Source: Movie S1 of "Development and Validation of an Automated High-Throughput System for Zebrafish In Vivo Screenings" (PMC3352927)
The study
The authors build a robotic platform that dispenses live zebrafish embryos into 96-well plates, adds compounds, films them and analyses the images. One of its two assays looks for drug effects on the heart.

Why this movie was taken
It is the untreated reference for the heart assay, to be compared with movies of drug-treated embryos. The embryo is transgenic, with copGFP (green) under the cardiac-specific Cmlc2 promoter, so green marks heart muscle cells. Single panel, widefield fluorescence, 10x objective, cropped around the heart. In this assay embryos are plated at 48 hours post-fertilization, filmed at about 51-57 hours, at 27.5 °C and without anaesthetic. The stated recording is 512 frames at 30 frames per second (about 17 s); many frames in the file are repeats, so the true sampling rate may be lower. No clock or scale bar; the embryo's orientation is not given and no heart parts are labelled.

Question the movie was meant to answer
How does the fluorescent heart move over the recording, in which regions, how often and how regularly?

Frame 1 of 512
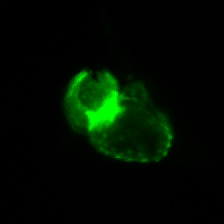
The embryonic zebrafish heart is a two-chambered muscular pump. From other work, pacemaker cells at the venous inlet start each beat. Excitation crosses the atrium, is delayed at the atrioventricular canal, then spreads through the ventricle, so blood is pushed from atrium to ventricle to outflow tract. At this age the canal has endocardial cushions rather than mature valve leaflets, and rates are typically about 2-3 beats per second. The Cmlc2 reporter marks the cardiomyocytes, not blood, calcium or voltage, so this untreated recording probes rhythm through wall motion.

Both chambers are visible. The larger one has a thin, beaded wall, probably individual cardiomyocytes stretched around a dark, blood-filled lumen; it is most likely the atrium, distended and in or near diastole. The smaller, rounder chamber has a thicker, brighter wall, as expected of the ventricle, and the gap in its far wall may be near the outflow. The intense patch between them probably marks the atrioventricular junction, where folded or overlapping muscle layers add up in widefield; it is saturated, so it need not mean higher expression. A single frame cannot show whether the ventricle is contracting or relaxing. Opposite size changes in the two chambers would test these identities.

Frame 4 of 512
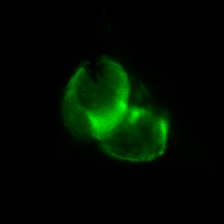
The atrium is contracting and driving blood into a relaxing ventricle. The thin-walled chamber draws in, mostly from its upper and outer walls, while the thicker-walled chamber widens and its lumen enlarges. This reciprocal change supports the chamber identities. The ventricle was still late in ejection at the start: its free wall draws in a little further before it turns outward. The atrial wall tightens first, with little net ventricular growth, and most of the filling comes in the last step.

Atrial cardiomyocytes probably shorten and crowd together: their beaded outline becomes smoother, and two bright patches form, one beside the junction and one on the far wall. The ventricular wall instead stretches, spreading its reporter-bearing cells over a larger surface. Tilt or focus could add to these brightness changes, which are too fast for altered Cmlc2 promoter activity.

The bright patch I placed at the junction spreads and dims as the ventricle fills. It begins to dim before the wall moves fast, so part of it was probably compacted ventricular wall; in the last step motion blur must add to the spreading. The first step carries much more of the beat than one frame should, so frames are probably missing there and the interval is likely nearer 0.2 s than the nominal 0.1 s.

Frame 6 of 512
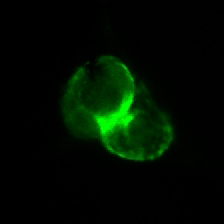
The atrium finishes emptying into the ventricle and then begins to refill, while the ventricle reaches its fullest. In the first step the atrial roof is still drawing down and the ventricle pushes the junction into the atrium, so the atrium loses about another third of its projected lumen. Its far wall has already begun to move outward, so the chamber does not relax everywhere at once. Only in the last step does the roof lift, the far wall's bright patch fade and the beaded outline return, as relaxed cardiomyocytes are stretched again, presumably by venous blood.

The ventricle's free wall still moves outward slightly, so ejection has not begun. Its junction-facing wall condenses from a broad, diffuse band into a narrow, intense one. This happens just as fast filling stops, so loss of motion blur probably explains much of it. In the last step the band turns back toward the ventricle while the free wall is still moving outward; basal muscle may be shortening first, or the band may simply recoil as the atrium relaxes.

The bright atrial patch beside the junction descends with the roof, and the swelling ventricle closes the gap, so the two merge. It therefore probably includes atrial roof muscle next to the canal, with or without canal muscle.

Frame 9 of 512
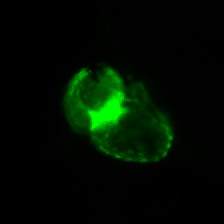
The ventricle is now in systole, ejecting blood while the atrium refills. Its free wall draws inward and its lumen shrinks, gently at first and most strongly in the last step. The wall opposite moves less but becomes brighter, probably because shortening cardiomyocytes thicken and crowd together. The junctional band, which had turned back toward the ventricle before the free wall did, now thickens into a broad patch. That fits basal muscle shortening early and then compacting and overlapping, but does not prove it, and saturation hides the detail.

As the ventricle shortens, it draws the junction toward itself. The atrium lengthens in that direction while its far wall barely moves, so ventricular pull probably assists venous filling, as atrioventricular-plane motion does in mammalian hearts. Its beaded wall is consistent with stretched, relaxed muscle.

The dark gap I linked to the outflow stays nearly fixed while the wall moves past it, so it may instead be a shadow from an overlying pigment cell.

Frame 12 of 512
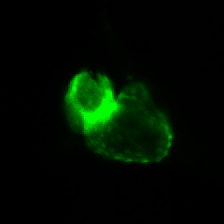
The ventricle finishes ejecting and reaches end-systole, while the atrium keeps filling. The free wall and the wall facing the atrium sweep inward ever more slowly and almost stop in the last step, the opposite wall moves little, and the lumen becomes smaller and rounder. Both walls brighten, as does the haze over the lumen, probably because cardiomyocytes shorten and thicken all around the chamber, including above and below the focal plane.

The junction follows the contracting ventricle, and the adjoining atrium extends into the vacated space. Its far wall stays almost still, so the atrium enlarges mainly at its ventricular end. There its wall unfolds and a cleft opens between the chambers, which fits passive stretch with venous inflow.

The dark notch again barely moves as ventricular muscle slides past it, further favouring an overlying pigment cell over an outflow opening.

The heart already passed its starting phase at about frame 10; the ventricle is now smaller than it was at the start. That return takes nine labelled frames, or 0.3 s, plus whatever was lost in the opening step, so the cycle is roughly 0.3-0.4 s. Regularity needs more beats.

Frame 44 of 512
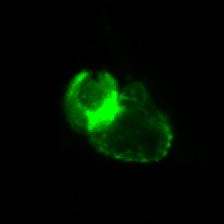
The heart repeats the same beat, with no visible change in contractile state. Both chambers return to nearly the same size and wall shape after 11 frames, and two such beats separate the previous frame from its later match. The cycle is therefore about 0.37-0.38 s, or roughly 2.6-2.7 beats per second by nominal timing. This suggests steady pacemaker firing with one-to-one conduction, although three beats are few for judging regularity.

The current frame catches the ventricle slightly earlier in ejection, so its wider chamber is a phase difference, not weaker contraction. Within the beat, the atrium starts to draw in its upper wall as the ventricle reaches its smallest size, then empties quickly. Most ventricular filling takes about two frames, whereas ejection is spread over about 0.2 s while the atrium refills, and the free wall moves outward up to about twice as fast as it moves inward. Slower ejection could reflect arterial resistance or the spread and duration of ventricular contraction. Conduction delay at the canal probably keeps the chambers out of phase; at 48 hours it is known from calcium mapping (PMC2430899).

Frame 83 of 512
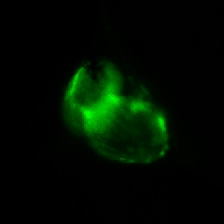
The heart keeps the same beat and strength, so the shift from ventricular ejection to atrial systole is only a difference in phase. In the latest cycle the atrium empties and the ventricle follows once, returning close to its starting shape after 11-12 frames. The ventricular state of the previous frame recurs 34 frames later, which fits three beats of 11-12 frames. This puts the period at about 0.37-0.39 s, or 2.6-2.7 beats per second. One-to-one conduction still fits, although the beats between were not all examined.

The current frame catches atrial muscle shortening: its upper wall draws down and thickens into the two patches seen in the first beat. Their return at the same places suggests reproducible folding or crowding of the wall. Meanwhile the ventricle relaxes and begins to fill, and its compacted junction-facing muscle spreads and dims; motion blur during the exposure may add to this. Contractile force and calcium handling are probably steady too, but the reporter shows only wall motion.

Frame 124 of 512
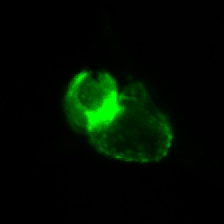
The heart keeps its rhythm and stroke; the ventricle is now late in ejection, with about four-fifths of its free-wall excursion done, and the atrium is distended, a different phase from the atrial systole seen before. Over the latest 11 frames, both chambers complete one emptying and refilling and return to almost the same outline. The earlier atrial contraction recurs about 34 frames later, which fits three beats of 11-12 frames, so the rate stays near 2.6-2.7 per second. This again fits steady pacing and one-to-one conduction, although intervening beats were not all examined.

The bright finger on the atrial side of the junction separates from ventricular muscle when the ventricle is full, then merges with it during ejection. It forms where the descending atrial roof meets the junction, so its return at the same phase could mark atrial roof muscle beside the canal, canal muscle, or both. Whether the canal closes against backflow cannot be judged, because the reporter marks neither blood nor endocardial cushions.

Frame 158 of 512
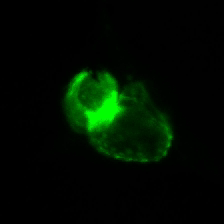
The heart keeps the same rhythm and stroke. Ventricle and atrium return to almost the same size and outline as before, with the ventricle small and the atrium distended. The match comes 34 frames later, fitting three beats of about 11.3 frames (nominally 0.38 s, 2.6-2.7 per second). The latest beat takes 11 frames, leaving 23 for the two before it. One-to-one conduction still fits, and each frame is a new sample, so a beat arriving more than a fraction of a frame early or late would show.

Following this phase through the latest beat shows how the chambers hand over. The ventricle's walls draw in a little further for two more frames while the atrium's upper wall stays folded beside the junction. That wall first tightens and moves inward in the next frame, when the ventricle is already starting to widen. Atrial systole therefore begins at about ventricular end-systole, with no clear overlap of the two contractions, and atrial emptying becomes fast once ventricular muscle relaxes. The reproducible sizes suggest steady filling and contractility, although a projected outline cannot give true stroke volume.

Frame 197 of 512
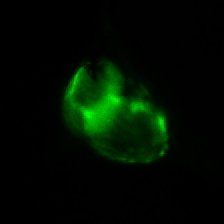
The heart keeps its rhythm and stroke; it is now in atrial systole, with the ventricle relaxing and filling, rather than in late ejection. The previous ventricular state recurs 34 frames later, which fits three beats of 11-12 frames. The latest atrial contraction also returns after about 11 frames, only slightly less advanced, so the rate stays near 2.6-2.7 per second. Steady pacing with one-to-one conduction still fits.

In this beat, the ventricle is smallest while the atrial upper wall is still folded. By the time that wall tightens into a smooth dome, the ventricle is already lengthening, the same hand-over as in the beat before.

Atrial muscle then crowds into the usual two patches. The one beside the junction starts on the upper wall and travels down with it as the atrium empties; the filling ventricle swells toward the patch and does most to close the gap. It therefore probably includes atrial roof muscle next to the canal. The return of both patches at the same sites suggests reproducible atrial shortening.

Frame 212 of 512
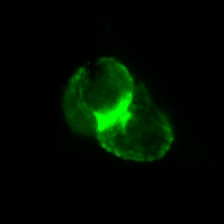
The heart completes another unchanged beat and now stands in early ventricular systole, with the ventricle still wide and the atrium relaxed and refilling. Nearly the same state appears 11 frames earlier (about 0.37 s), so the rate stays near 2.6-2.7 per second and steady pacing with one-to-one conduction still fits.

At its smallest, the ventricle barely changes from one frame to the next while the atrial roof remains folded. That roof then tightens into a dome just as the ventricle starts to lengthen, so the two contractions again hardly overlap.

The junction-facing ventricular muscle narrows from a diffuse band to an intense one within one or two frames, before the atrium has finished emptying, so the end of fast motion blur probably explains much of that step. The band then moves back toward the ventricle and thickens while the free wall is still at or near its widest. At 48 hours, calcium activation spreads from the canal across the ventricle toward the outflow, before trabeculae form (PMC2430899), so basal muscle may indeed shorten first. Recoil as the atrium relaxes, or rotation bringing that wall edge-on, could look similar.

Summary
The embryonic heart works as two muscular chambers in series. From other work, activation starts at the venous inlet, slows at the atrioventricular canal and then crosses the ventricle toward the outflow (PMC2430899). The Cmlc2 reporter shows only cardiomyocyte wall motion. The movie opens late in ventricular ejection and appears to skip two to three frames after the first. The thin-walled atrium then contracted and finished emptying by frame 5, while the thicker-walled ventricle filled to about frame 6. The ventricle next shortened over about 0.2 s, drawing the junction toward itself as the atrium refilled. It passed its starting phase near frame 10 and was smallest at frame 12.

The heart repeated this cycle to the end of the recording, about 45 beats averaging 11.35 frames (0.38 s). Similar phases gave similar chamber outlines throughout, and the ventricle's widest and narrowest positions did not drift. This suggests steady pacing, conduction and contractility, though voltage, calcium and blood flow were not recorded.

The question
The movie answers it clearly. Both chambers move in alternation. The atrium's roof and far wall draw in during its systole (frames 4, 83, 197). The ventricle's free wall and junction-facing wall move most during ejection (frames 6-12), when the far atrial wall stays nearly still. The roof starts inward just as the ventricle reaches its smallest size, so the contractions hardly overlap.

The heart beats about 2.6 times per second, or 158-159 per minute, if playback is real time. That lies between published means of 137 at 48 hours and 171 at 72 hours (PMC13262856). No beat is missing, extra or visibly weaker, and each cycle pairs one atrial with one ventricular contraction. Intervals range from 11.2 to 11.5 frames (standard deviation about 3 ms), with a slow shortening of under 1% from first to last beats. Apart from the opening skip, frames are evenly spaced and none repeats. The same analysis readily shows two atrial contractions per ventricular one in the study's terfenadine-treated embryo, so such a block would not have been overlooked here.

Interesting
1. The contracting ventricle pulls the junction toward itself while the adjoining atrium lengthens (frames 9-12). This may assist venous filling. I am confident of the motion, less so of its function. Tracking red cells at the inlet, with ventricular contraction selectively blocked, would test it.

2. Junction-facing muscle turns back toward the ventricle and thickens while the free wall is still moving outward or at its widest (frames 5-6, 199-201), so basal muscle may shorten first. My confidence is low: the band's initial narrowing coincides with the end of fast motion and may be lost blur, and its return could be recoil as the atrium relaxes. Fast light-sheet imaging of calcium or voltage together with wall motion would show the activation order.

3. Most ventricular filling takes about two frames and coincides with the later part of atrial contraction, whereas ejection is spread over about 0.2 s; the free wall moves outward up to twice as fast as inward. Atrial systole may therefore supply most filling. Slower ejection could reflect arterial load or the spread and duration of ventricular contraction. My confidence is moderate for the timing, lower for the causes. Optogenetically silencing the atrium would test its contribution, and changing vascular resistance would test the load.

